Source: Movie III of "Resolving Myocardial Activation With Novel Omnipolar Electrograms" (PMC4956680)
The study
The authors test a signal-processing method that estimates the direction and speed of cardiac activation at single locations, without activation times, in cell monolayers, 3D tissue constructs, rabbit hearts and pigs.

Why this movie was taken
It is an optical recording of one of three 3D constructs, in which cardiomyocytes derived from human stem cells (the paper says both embryonic and induced pluripotent) fill the pores of a scaffold. The constructs were conditioned to conduct more slowly than normal. Cells were loaded with the calcium dye Fluo-4. The grey image appears to be the construct; the colour overlay (green to red) is presumably the calcium signal, but no colour scale is given. The dark round area at right is not explained. Single panel, 100 by 100 pixels. The same CMOS camera set-up was used for monolayers at 333 Hz and 0.05 mm/pixel; whether these values apply here, and the playback rate, are not stated.

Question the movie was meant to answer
Where does activity appear in the construct, and how and in which direction does it travel over time?

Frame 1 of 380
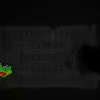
The tissue is a slab of stem-cell-derived human cardiomyocytes packed into the pores of a scaffold, whose faint lattice shows across the construct. In cardiomyocytes generally, an action potential opens L-type calcium channels, the entering calcium releases more from the sarcoplasmic reticulum through ryanodine receptors, and the cytosolic rise triggers contraction. Gap junctions pass depolarizing current to neighbours, so excitation travels as a wave; SERCA and the sodium-calcium exchanger then clear the calcium. Fluo-4 reports that calcium transient, which follows the voltage upstroke by a short delay and outlasts it, so its leading edge can track activation. These constructs were conditioned to conduct slowly, and scaffold struts or poorly coupled cells could bend or delay the wave. The experiment asks where activity starts and which way it travels.

At this moment, cells in only one small patch show elevated calcium, at the end of the construct opposite the unexplained dark area. The signal is probably strongest toward the patch's lower side, although no scale is given. The rest of the construct shows no signal above the display threshold. Those cells may be at resting calcium, but they could also be in a later phase of the transient that the overlay leaves out. The patch could be a spontaneous focus, a paced site, a wave entering from outside the view, or the remnant of an earlier beat; one frame cannot separate these.

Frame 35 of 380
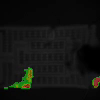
The cardiomyocytes are conducting a calcium wave, which argues against a fading remnant of an earlier beat as the source of the first patch. Excitation moves from that end toward the lower margin, then turns along it toward the dark-area end. Cells at the original site drop below threshold as those ahead rise, and the strongest signal often lies near the advancing side, so the overlay probably emphasizes the rising phase of the transient.

Conduction is uneven. A smaller active area farther inside the construct separates, nearly fades, then strengthens farther along and rejoins the marginal wave, making one broad front. Struts or weak gap-junction coupling probably delay some paths, though connections could also run below threshold or out of focus. The quiet upper tissue may be refractory or not yet reached; the curved path alone does not establish re-entry.

Late in the interval, cells below the dark area activate with no visible link to this wave, suggesting a second focus or a wave entering from outside the view.

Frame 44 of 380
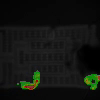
The main wave hesitates, then moves on toward the dark-area end. Its front stays in place for about four frames, with its strongest calcium signal pinned on the lower margin, while the inner arm weakens and is all but cut off for a single frame. The signal then lengthens forward along the margin and climbs into the arm, making one solid front again. The marginal cells probably supply depolarizing current to poorly coupled cells farther in, which fire only after a delay. The arm's link was lost so briefly that it may have stayed connected just below the display threshold. Cells behind the wave keep dropping out, and the upper tissue stays quiet.

Below the dark area, the second active region spreads toward the oncoming wave, and by the end its centre has dropped below threshold inside an active ring. Because those central cells were strongly active earlier, the gap is not inexcitable tissue. The ring favours outward spread from a focus or local breakthrough, but signal persisting at the edge of view leaves an outside source possible. The two waves are approaching each other but have not met.

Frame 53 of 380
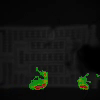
The two waves are now converging through the tissue along the lower margin. The main wave's front moves steadily toward the dark-area end, even while calcium signal in its inner arm weakens and then strengthens again. The arm stays connected throughout, so this dip is unlikely to be conduction failure. More likely, the front is crossing scaffold pores with fewer, weaker or out-of-focus cardiomyocytes. This supports the earlier alternative that the arm can remain connected below threshold.

Below the dark area, the ring opens on the side away from the main wave. Signal there drops out, leaving only a remnant at the edge of view, while the opposite side advances and its strongest signal shifts down to the margin. Thus the ring has become a wave heading toward the first, at roughly similar speed. The outward side may have reached the construct's end or left the view. The tissue between the fronts remains quiet. If they meet, they should extinguish each other, because refractory cells would lie behind each front.

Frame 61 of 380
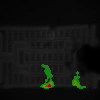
The two waves keep closing on each other: the quiet gap between their fronts shrinks by about two-fifths, both fronts contributing at broadly similar speeds. Cells behind the main wave drop below threshold faster than new ones are recruited, so its wide active area narrows to a band. This fits brief calcium rises passing from cell to cell, although the threshold hides their slower decay.

The inner arm strengthens, then spreads deeper into the construct while its signal falls. Its tip lags behind the marginal front, so deeper cells are probably activated late, through weaker coupling or a longer route between pores. Those newly active cells are evidently not refractory, though the tissue above stays quiet.

In the second wave, the last signal at the edge of view disappears and the strongest activity moves from the margin to the advancing side, then fades. Because the arm dims at about the same time, image processing could contribute as well as sparse cells. The waves have not yet met.

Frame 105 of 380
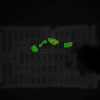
The two waves meet along the lower margin and cancel there, while excitation deeper in the construct carries on. Calcium first rises in the arm's inner tip and in cells beside the dark area, then one continuous active column links the two waves. The marginal signal soon disappears and does not continue past the meeting place, as expected if each front runs into cells left refractory by the other.

The surviving inner front heads into the upper tissue that had stayed quiet, so those cells were probably not yet reached rather than refractory. The front fans out as an arc. One end turns back toward the end where activity was first seen, and the other moves up past the dark area. This return path makes re-entry more plausible, but no cells have yet been seen to fire again.

The arc's middle drops out, then reappears farther on, probably because cells there are sparse or delayed, or their signal falls below threshold.

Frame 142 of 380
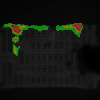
The excitation that survived the collision reaches the upper margin and splits, running along it both ways. The arc first spreads outward into a crescent whose near limb hooks back toward deeper tissue. Once it meets the margin, the calcium signal strengthens, then its peak moves to the two corners while cells between them fade. Cells at a free edge have no tissue ahead to draw off depolarizing current, which can speed their upstroke; denser cells there could also explain the strength. A fixed gap remains at the notch in the margin, probably because cells are missing there, but each side was reached from within.

The other limb advances, with breaks, toward the end where activity was first seen. The hooked tip thins, fragments and falls below threshold, perhaps meeting refractory or poorly coupled cells. The overall path now nearly completes a loop, strengthening the case for re-entry, but no cells that fired earlier have clearly fired again.

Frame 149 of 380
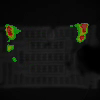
The two halves of the split wave have left the middle of the upper margin and are turning down the two ends of the construct. Along the margin between them, calcium falls below threshold. A thin strip returns there briefly, but it hugs the edge and does not spread, so threshold flicker or contraction moving the edge is likelier than refiring.

At the end where activity was first seen, the strongest signal shifts outward and down from the corner. The limb below it breaks into patches displaced the same way, and a small new patch appears ahead of them and persists. Excitation is probably advancing through sparse or weakly coupled cells, with intervening cells below threshold.

Near the dark area, activity also moves outward, and a second strong spot develops below the corner. That tissue may be newly reached, since the earlier arc passed farther in. Re-entry remains possible but unproven: neither front has clearly re-excited cells that fired earlier.

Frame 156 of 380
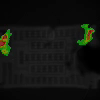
The limb returning toward the end where activity was first seen has reconnected. Cells between its patches rise above threshold, joining them into one band whose calcium signal strengthens. This supports the earlier idea that the gaps were delayed or weakly signalling cells rather than conduction block. The band then moves outward to the edge of view, while cells at the corner and on its inner side drop out. Its lower end creeps only slightly farther down. The small patch below it faded before the band arrived, so it was probably a local remnant or isolated response, not the advancing front I suggested.

At the other end, the front bows outward into a crescent as its strongest signal leaves the upper margin. Its lower end stays beside the dark area's upper border without entering it, so that region may lack excitable cells or be hidden from view. The upper-margin strip flickers again without spreading. Re-entry remains unproven: activity is nearing the original end, but repeat firing of the same cells is not yet clear.

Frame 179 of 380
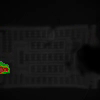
The returning limb has brought excitation back to the end where activity was first seen, and the circuit now appears to close. Cells higher on that end drop out while activation moves down along the edge of view. The active group shrinks to a thin strip, loses its strong signal and creeps, then moves faster as calcium strengthens and spreads inward. Probably few or poorly coupled cells carried the wave through this stretch before it entered better-connected tissue, though part of it may run outside the view. The patch's position and strong lower side resemble the first one, so repeat firing, and hence re-entry, is now likely; a focus firing at the same place is less favoured by this continuous approach.

At the other end, the crescent opens around a small quiet patch and breaks up. The remaining activity moves down along the edge of view to the dark area's upper border, spreads briefly along that border, then disappears. It may be travelling unseen around the dark area. If so, activity should reappear below it, which would suggest two loops sharing the central path.

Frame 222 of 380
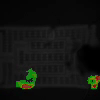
The cardiomyocytes that carried the first wave have recovered and are firing again along the same route, which strongly supports re-entry. From the original end, excitation descends to the lower margin and turns along it, while a small inner active area again separates, almost fades, strengthens and rejoins the marginal wave before the arm weakens once more. Such faithful repetition suggests that the delays are built into the tissue, through pore layout, sparse cells or weak coupling. The same stage recurs after about 182 frames, one circuit. The second passage is not a copy of the first, since the active areas differ in detail.

Below the dark area, calcium reappears first at the edge of view, then spreads inward and down to the margin, leaving a small quiet centre. It does so about 40 frames after activity first reached the dark area's upper border at that edge, roughly the time a wave at the speed of the main marginal front would need for that distance. This matches the predicted return around the dark area, so I now favour an entering wave over the focus or breakthrough suggested earlier. Together, the paths fit figure-of-eight re-entry: two oppositely rotating loops sharing the central path, although this loop's outer portion remains unseen.

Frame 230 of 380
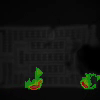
The second circuit is again sending two waves toward each other through recovered tissue along the lower margin. Their fronts advance at broadly similar speeds, and the quiet gap between them shrinks by about a quarter. Behind the main wave, cells drop below threshold faster than new ones are recruited, so its active area shortens. Its inner arm stays connected while calcium strengthens at its base and then weakens, as in the first circuit. This recurrence fits a fixed local feature, such as sparse or weakly coupled cells, better than chance variation.

Below the dark area, the quiet centre enlarges and opens outward as the strongest signal shifts to the advancing side. Cells at the edge of view stay strongly active after the centre drops out, although they rose first. A simple entering wave would leave them first, so they probably have larger or longer transients, or excitation is still arriving from outside. That keeps the unseen return path likely but unproven.

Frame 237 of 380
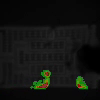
The two waves of the second circuit keep converging, and the quiet gap between them closes by about a third. The main front gains somewhat more ground in these few frames, but each front moves in small steps. Since the last few frames of the returning wave's descent the two have advanced almost equally, so their conduction speeds along the margin remain similar.

In the main wave, cells in the old inner arm drop below threshold as others on its advancing side take over. These first form a narrow column running inward from the margin, and then calcium climbs in a compact group at its inner end. The arm strengthened at the same stage of the first circuit, again pointing to a fixed tissue feature. Probably that group is denser or better coupled and rises nearly together, while sparser cells link it to the margin.

Below the dark area, the lingering signal at the edge of view flickers out without sending a new front inward. That favours longer local transients over continued arrival, though refractory cells could also have blocked late excitation. The second wave is left compact, its peak returning along the margin toward the advancing side. The waves have not met.

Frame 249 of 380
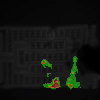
The fronts along the lower margin have nearly met, and excitation on both sides is now spreading inward ahead of their collision. The quiet gap shrinks by about three quarters, with each front covering almost the same distance.

The main wave's inner group passes its activity deeper while cells linking it to the margin drop below threshold. Its detached tip creeps inward, nearly fades, then strengthens again. Probably it is travelling through sparse or weakly signalling cells, and is kept going by connections that do not reach the display threshold.

Beside the dark area, the second wave extends into a narrow column whose tip advances much faster than the marginal fronts. Those cells may be better coupled, or a front lying nearly parallel to the column may reach them almost together. Both inward branches recall the first circuit's pre-collision stage, supporting a stable re-entrant path.

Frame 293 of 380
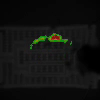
The two waves have again met and cancelled at the lower margin, while excitation deeper in the construct survives and travels up the central path. Cells across the gap rise into a strong column as the fronts join; its strong signal is lost within about eight frames and the last weak marginal trace a few frames later, with nothing continuing past the meeting place. In engineered excitable tissue, colliding waves speed up locally and have steeper upstrokes (PMC6062105), which could contribute to the strong column; the main wave was already strong there, however. The column beside the dark area fades as its activity shifts inward, favouring a broad front arriving side-on over fast conduction along it.

The inner arc then climbs, splits at its middle and fragments before rejoining just below the upper-margin notch, where calcium strengthens. The first circuit's arc also lost and regained its middle, so sparse or delayed cells there, rather than lasting block, probably cause the gap. Cells on the shared central path have now fired twice, further supporting figure-of-eight re-entry.

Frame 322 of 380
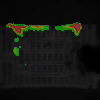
The second circuit's surviving front reaches the upper margin and divides again, sending excitation to both corners, about one circuit after the same stage in the first. Calcium signal strengthens along the margin on each side of the unchanged notch, then peaks at the corners as cells between them fade. The front meets much of the margin nearly side-on, so adjoining cells probably fire almost together, which need not mean faster conduction along the edge. A small group at the far corner, near the original end, rises before the marginal band joins it, suggesting hidden or subthreshold conduction ahead of the visible front.

The other limb curls deep into the construct, then its tip nearly stalls, fragments and fades while the limb above keeps moving outward in pieces. The tip probably meets refractory cells recently excited by the lower wave, or loses drive at its sharp curve. Its repeated failure here suggests a pivot for this loop.

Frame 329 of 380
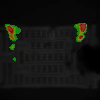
The excitation has left the upper margin and is turning down both ends of the construct, repeating the first circuit's course. Cells along the margin on either side of the notch fall below threshold within about two frames, almost together, as expected if a nearly side-on front made them fire together.

At the end where activity was first seen, the patch just below the corner strengthens in place before the corner's signal joins it. Those cells were therefore already activating, probably driven through sparse or subthreshold neighbours. The next patch flares, then shrinks and shifts outward, and a small group lights up farther down. Such a group appeared at this stage before, so a fixed cluster of responsive cells is likelier than a chance isolated response. The deep tip's last trace disappears without restarting, consistent with a pivot there.

Near the dark area, the corner's activity reaches downward and a second strong spot develops, again as before, suggesting that tissue structure sets the sequence.

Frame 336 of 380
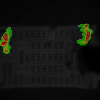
The limb returning toward the end where activity was first seen joins up again and travels outward, as in the first circuit. Cells between its patches rise within about four frames, making one band whose strongest calcium signal moves down and out to the edge of view. Its lower end then stalls, so excitation there is mainly crossing sideways, probably because few well-coupled cells lie directly below. The small group farther down shrinks in place and vanishes without joining, perhaps too few cells to drive their neighbours.

At the other end, the two strong spots merge into an outward-bowing crescent. Cells at the corner and on its inner side decline, while its lower end follows the dark area's upper border without entering.

The strip along the middle of the upper margin returns for about three frames, but it is fainter and shorter-lived than before, and its second flicker does not recur. This loose repetition fits a fading signal hovering near threshold along the edge; contraction shifting the edge remains possible, but the still grey image cannot show it. The main route repeats closely while such small details vary, as expected of stable re-entry.

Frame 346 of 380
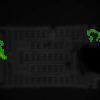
The wave is passing out through both ends of the construct on its way back toward the lower tissue. Near the dark area the crescent splits into two outward tongues around a small region that stays mostly below threshold. The upper tongue carries the stronger calcium signal and reaches the edge of view, where it joins a patch that had risen separately; the lower one fades and breaks up. That quiet region is probably bypassed rather than recovered, perhaps because it has few or poorly coupled cells. The exit supports an unseen route around the dark area, but does not prove it. A small group on the dark area's inner border flares and vanishes without spreading.

At the original end, cells on the inner and upper sides drop out, leaving a thin, weaker strip at the edge of view whose strongest signal shifts to its lower end. That end creeps downward, so conduction slowed there rather than failing, probably through the same sparse stretch as in the first circuit.

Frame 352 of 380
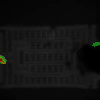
At the end where activity was first seen, the cardiomyocytes keep the returning wave alive through its narrowest stretch. Cells along the upper part of the strip drop below threshold, leaving a compact group at the edge of view whose lower end creeps only slightly downward while its calcium signal rises to the strongest level of this interval. This supports slowed conduction rather than failure. The few active cells probably must charge many resting or weakly coupled neighbours before the wave can go on, although excitation may also be passing outside the view. A small group just ahead lights up for a few frames and fades without spreading, so it did not carry the front forward.

Near the dark area, both tongues vanish within a few frames. Activity moves down at the edge of view, then broadens into a strip along the dark area's upper border. This again fits a wave rounding that area, mostly unseen; reappearance below it would be the test.

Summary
The cardiomyocytes behave as a coupled excitable sheet. Gap-junction current brings each group to threshold, its Fluo-4 signal rises above the display threshold for about 10 frames, and the cells must recover before firing again. Excitation is first seen at the end opposite the dark area (frame 1) and runs along the lower margin. A second wave appears below the dark area at frame 25 and heads toward it. They meet at about frame 70 and cancel at the margin, but a deeper front survives, climbs the centre, splits at the upper margin by frame 142 and turns down both ends. It is back at the original end by frame 179, and recovered cells repeat the route, with another collision at about frame 251 and ascent by 293. From frame 352 to the end, the second return starts a third passage toward the lower margin. The sequence best fits figure-of-eight re-entry with a circuit of about 182 frames; frames cannot be converted to seconds. It is not a replayed cycle, because matching frames of the two circuits differ in detail. Self-sustained re-entrant calcium waves are known in rings of human stem-cell-derived cardiomyocytes (PMC7070090).

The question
The movie answers this partly. Activity is first seen at the end opposite the dark area (frame 1), but what started it came before the recording or lay outside the view. The route is clear: along the lower margin from both ends (frames 35–61, 222–249), inward and up the centre (105, 293), outward along the upper margin (142, 322), then down both ends (149–179, 329–352). Activation timing makes one full turn around each side in opposite directions, and none around the central path. Return at the original end is nearly continuous. Return around the dark area is inferred: activity reaches its upper border at the edge of view at frame 166 and appears below it at 206, a delay that fits the speed of the marginal fronts. Those fronts move steadily, about 0.8 pixel per frame in both circuits; true speed needs confirmed time and distance scales.

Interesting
First, the loops may turn around different cores. One seems to circle the dark area, while the other's tip fades in tissue with no obvious hole (frames 142, 322), and a full turn of timing is found around a path only about a quarter of the view across. This could mean one anatomical and one functional pivot, or hidden poor coupling. I am moderately sure. Voltage mapping of the whole construct, then staining for cells and connexin-43, would test it.

Second, the returning wave narrows, weakens and nearly stalls at the original end, then strengthens before it speeds up (frames 156–179, 346–362). A few cells may be driving a large load, making this a weak link. Confidence is moderate, because part of the path may lie outside the view. A wider view, mild gap-junction block or a local cut could show whether the loop depends on it.

Third, the inner arm separates and rejoins at nearly the same stage of both circuits (frames 9–25, 190–209), suggesting fixed structural delays. Confidence is moderate, because small details such as brief edge flickers do vary and the threshold hides weak signals. Unthresholded raw traces and pacing from other directions would test both.

